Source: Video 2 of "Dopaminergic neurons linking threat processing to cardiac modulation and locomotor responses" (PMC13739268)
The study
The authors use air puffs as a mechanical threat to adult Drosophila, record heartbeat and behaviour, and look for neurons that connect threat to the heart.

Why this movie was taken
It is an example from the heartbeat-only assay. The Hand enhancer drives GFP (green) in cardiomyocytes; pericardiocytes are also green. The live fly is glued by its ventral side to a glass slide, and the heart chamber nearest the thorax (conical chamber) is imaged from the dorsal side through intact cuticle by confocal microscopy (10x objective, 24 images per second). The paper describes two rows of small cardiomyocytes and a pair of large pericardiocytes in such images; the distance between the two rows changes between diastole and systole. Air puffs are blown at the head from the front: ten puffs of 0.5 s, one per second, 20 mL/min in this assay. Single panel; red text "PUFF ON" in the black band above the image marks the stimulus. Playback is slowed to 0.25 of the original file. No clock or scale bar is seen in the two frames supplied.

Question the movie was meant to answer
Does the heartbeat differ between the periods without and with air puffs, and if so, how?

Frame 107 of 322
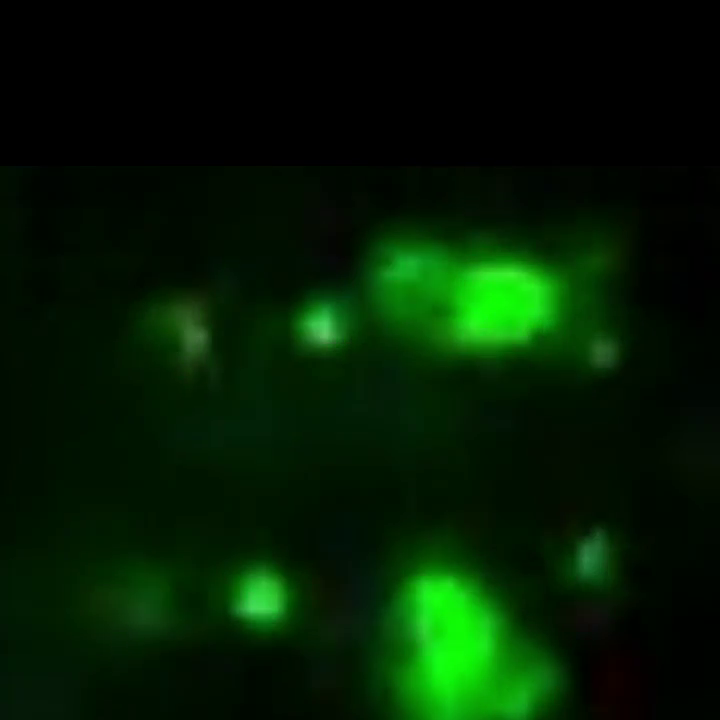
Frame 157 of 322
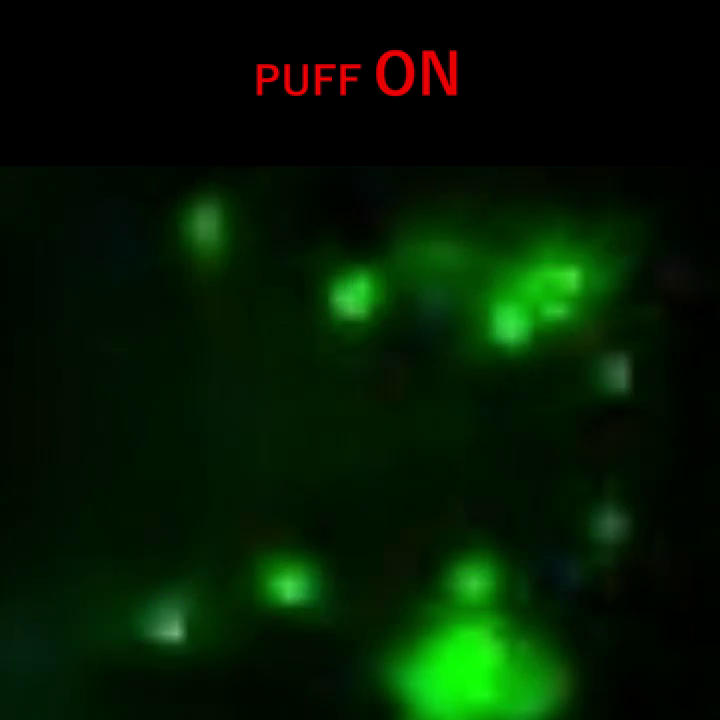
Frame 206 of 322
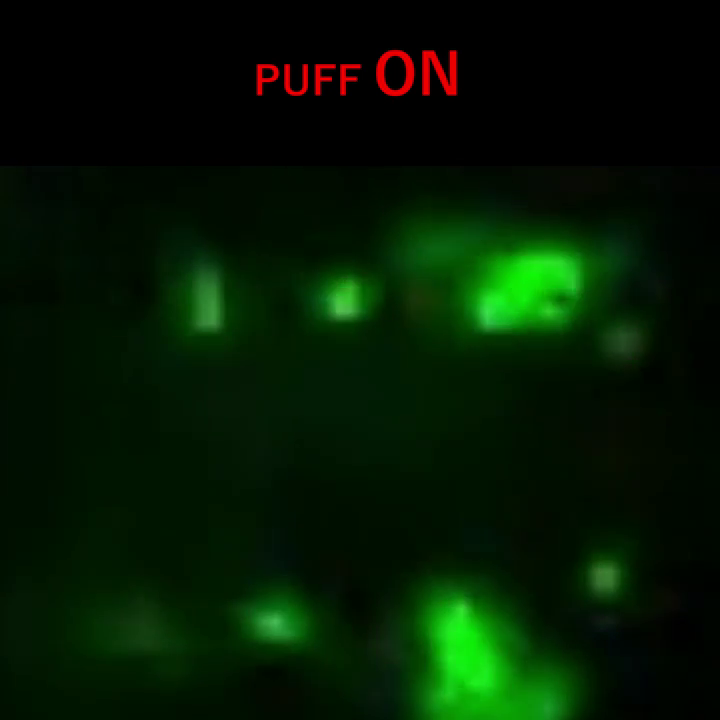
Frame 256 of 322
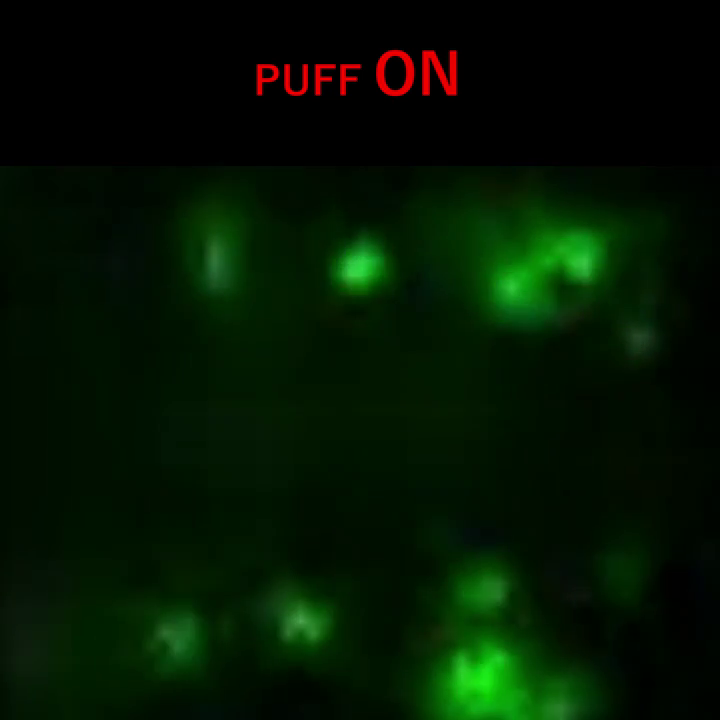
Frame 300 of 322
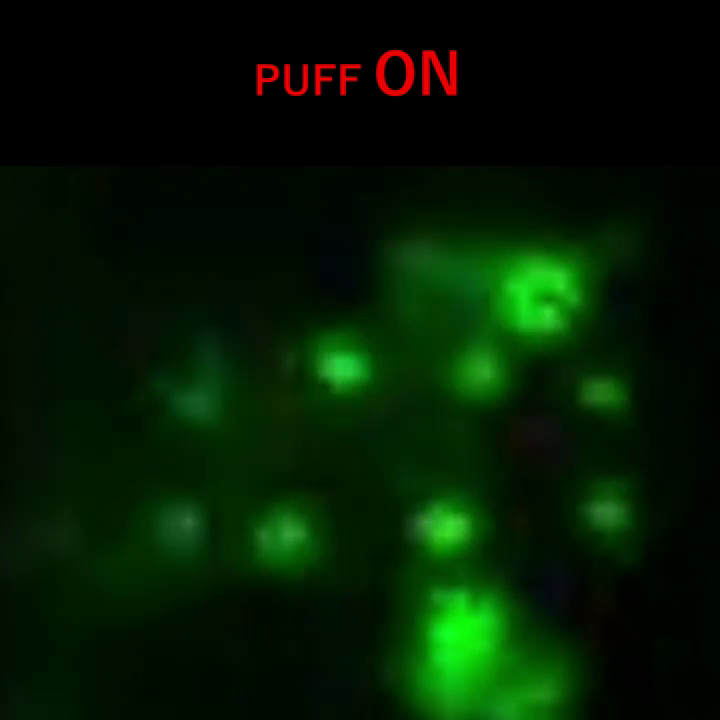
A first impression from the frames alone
The heart lurches along its axis in step with the reversed bouts. Seen: beyond the slow drift in my summary, cardiomyocytes lie furthest toward the pericardiocyte end in frames from or near reversed runs (157, 188, 223, 248, 256, 257) and sit back in frames with open-end beats or pauses (171, 180, 206, 231, 265). The displacement occurs in diastole too (223, 256), so it is not only the pull of a reversed systole. Frame 274 is a partial exception. Inference: each bout accompanies a brief abdominal movement or pressure change. Stretch could trigger the caudal pacemaker, or one neural command could drive body muscle and heart together.

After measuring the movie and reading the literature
Fly heart lurches and reverses with each puff
In one fly, the heart shifted along its axis in 5 of 5 one-second puff cycles and all 14 reversed beats fell in the same part of the cycle, so the puff itself is the simplest common cause, but whether wind push, bracing or a stretch reflex links them is untested.

What cannot be tested comes first: this is one fly and five puff cycles, single puffs are not marked, and nothing here separates wind push from bracing or from a stretch reflex.

The first reader saw the heart slide along its axis when its beats run backwards. Tracking every unique frame confirms it. Before the puffs, 27 of 27 beats close left end first, with an axial swing of about three half-pixels. Under the puff label the tissue drifts rightwards and makes an excursion in 5 of 5 one-second cycles. With the heart open the excursion is about 2.5 half-pixels, present in 4 of 4 cells and in a pericardiocyte, which is not beating wall. That is probably below one native pixel, and only +0.7 if the window is taken exactly from label onset; a lag of about five frames fits best. The conspicuous lurch, five to seven units, comes as the right end closes and is the stroke of the reversed beat.

Direction follows the same cycle. After I corrected a tracking slip at three frames, 14 of 22 beats were right-first, all 14 at phase 2-17, while 6 of 8 left-first beats fell in the gaps. With the unlagged half-second window it is 10 of 14 against 1 of 8 (p=0.024), and one stricter variant is not significant (p=0.15). The rhythm matches the 500 ms open, 500 ms closed valve in Methods.

Does the shift lead? Before the first reversed beat of a cycle the open heart moved +6.0, +9.6, +0.5, +7.4 and +2.9 units, against -0.6 +/- 0.7 in baseline: 4 of 5 support a lead and one does not, and some values include the start of closure. A left-first beat (276) also followed a shift, so displacement does not force reversal. Long pauses before left-first beats show no shift, so filling is not the cause.

The simplest reading is that each puff drives both. A stretch trigger or a shared neural command, the reader's ideas, remain possible and untested.

The paper counts beats from motion perpendicular to the tube and reports average slowing; I found no direction or axial movement in the text read. Its figures could not be opened and the one supplement says nothing. The nearest paper opened, PMC2944847, shows abdominal contractions coordinated with heartbeat direction in mosquitoes, spontaneously. What is left as new is the timing to a puff train in an adult fly. As a by-product, reversed beats follow each other at 0.16 s, faster than baseline 0.19 s, so in this fly the slowing sits in the gaps. More flies, a valve trace and muscle block would decide.

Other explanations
1. Pull of the reversed systole on the cells. For: the biggest jump (5-7 units) is at right-pair closure. Against: creep with the heart open in 4 of 5 cycles, and +3.8 before a left-first beat (276). Certain contributor; sole cause about 20%, raised because 1 of 5 cycles has no creep (+0.5) and some 'open' frames already include early closure.
2. Stretch triggers the other pacemaker. For: shift leads in 4 of 5. Against: cycle 3, and the left-first beat at 276 after a shift. Untested; about 15%.
3. One neural command to body muscle and heart. Compatible; no muscle record. About 30%.
4. Air push on the body plus an independent cardiac reflex. Compatible; pipette ~2 mm in front of the fly, abdomen glued ventrally. About 35%.
5. Filling of the tube after a pause. Against: three long pauses before left-first beats, x change -0.9 to +0.3. About 5%.
6. Focus or tracking artefact. Lower pericardiocyte brightness falls in the windows (-2.7 against +3.7), so some depth change is likely; three mis-tracked frames were found and corrected without changing the result. As sole cause about 5%.
7. Chance rhythm of spontaneous reversals near 1 s: 0 of 27 baseline beats reversed, but baseline is only 5 s. About 10%.
These overlap and are rough.

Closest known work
Nearest opened: PMC2944847. Mosquito abdominal contractions are synchronised with the later part of forward heartbeat periods. Same: abdominal movement and heart direction are coordinated. Different: spontaneous, forward phase, no stimulus. It cites (not opened) glutamatergic control of retrograde beats in Drosophila.
PMC13542457 (opened): mosquito hearts reverse about nine times a minute. Same: reversal is ordinary. Different: not stimulus-locked.
PMC13739268 (source, opened): puff-induced slowing, no direction.
PMC8623483 (opened): no relevant passage returned.
PMC10345120 (title and opening only): mechanical threat in flies, no heart.
From memory, untested leads: touch-evoked cardiac reflexes in moth larvae; Wasserthal on reversal and ventilation in flies; searches did not reach them.
Left as new: timing of reversal and tissue shift to a 1-s puff train, in one adult fly.

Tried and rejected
Blob-based pericardiocyte tracks: identity swaps, replaced by template registration. Closure index used alone on all frames: confuses reopening with closing order. U4 mis-tracked at 167, 224, 228; corrected, same 14/8 split. The very large lag at 167 and the two of -0.7 at 224 and 228 in a check came from this slip (now -0.63, -0.19, -0.14). Label-aligned window: weaker, reported. Registration of Videos 1, 4, 5: uninformative; first script failed on a library argument. Which end is head-side could not be settled without Figure 2b, so I use left-first and right-first and do not endorse 'caudal pacemaker'. Tests that could not be run: valve trace, muscle block, stretch without puffs, more flies.

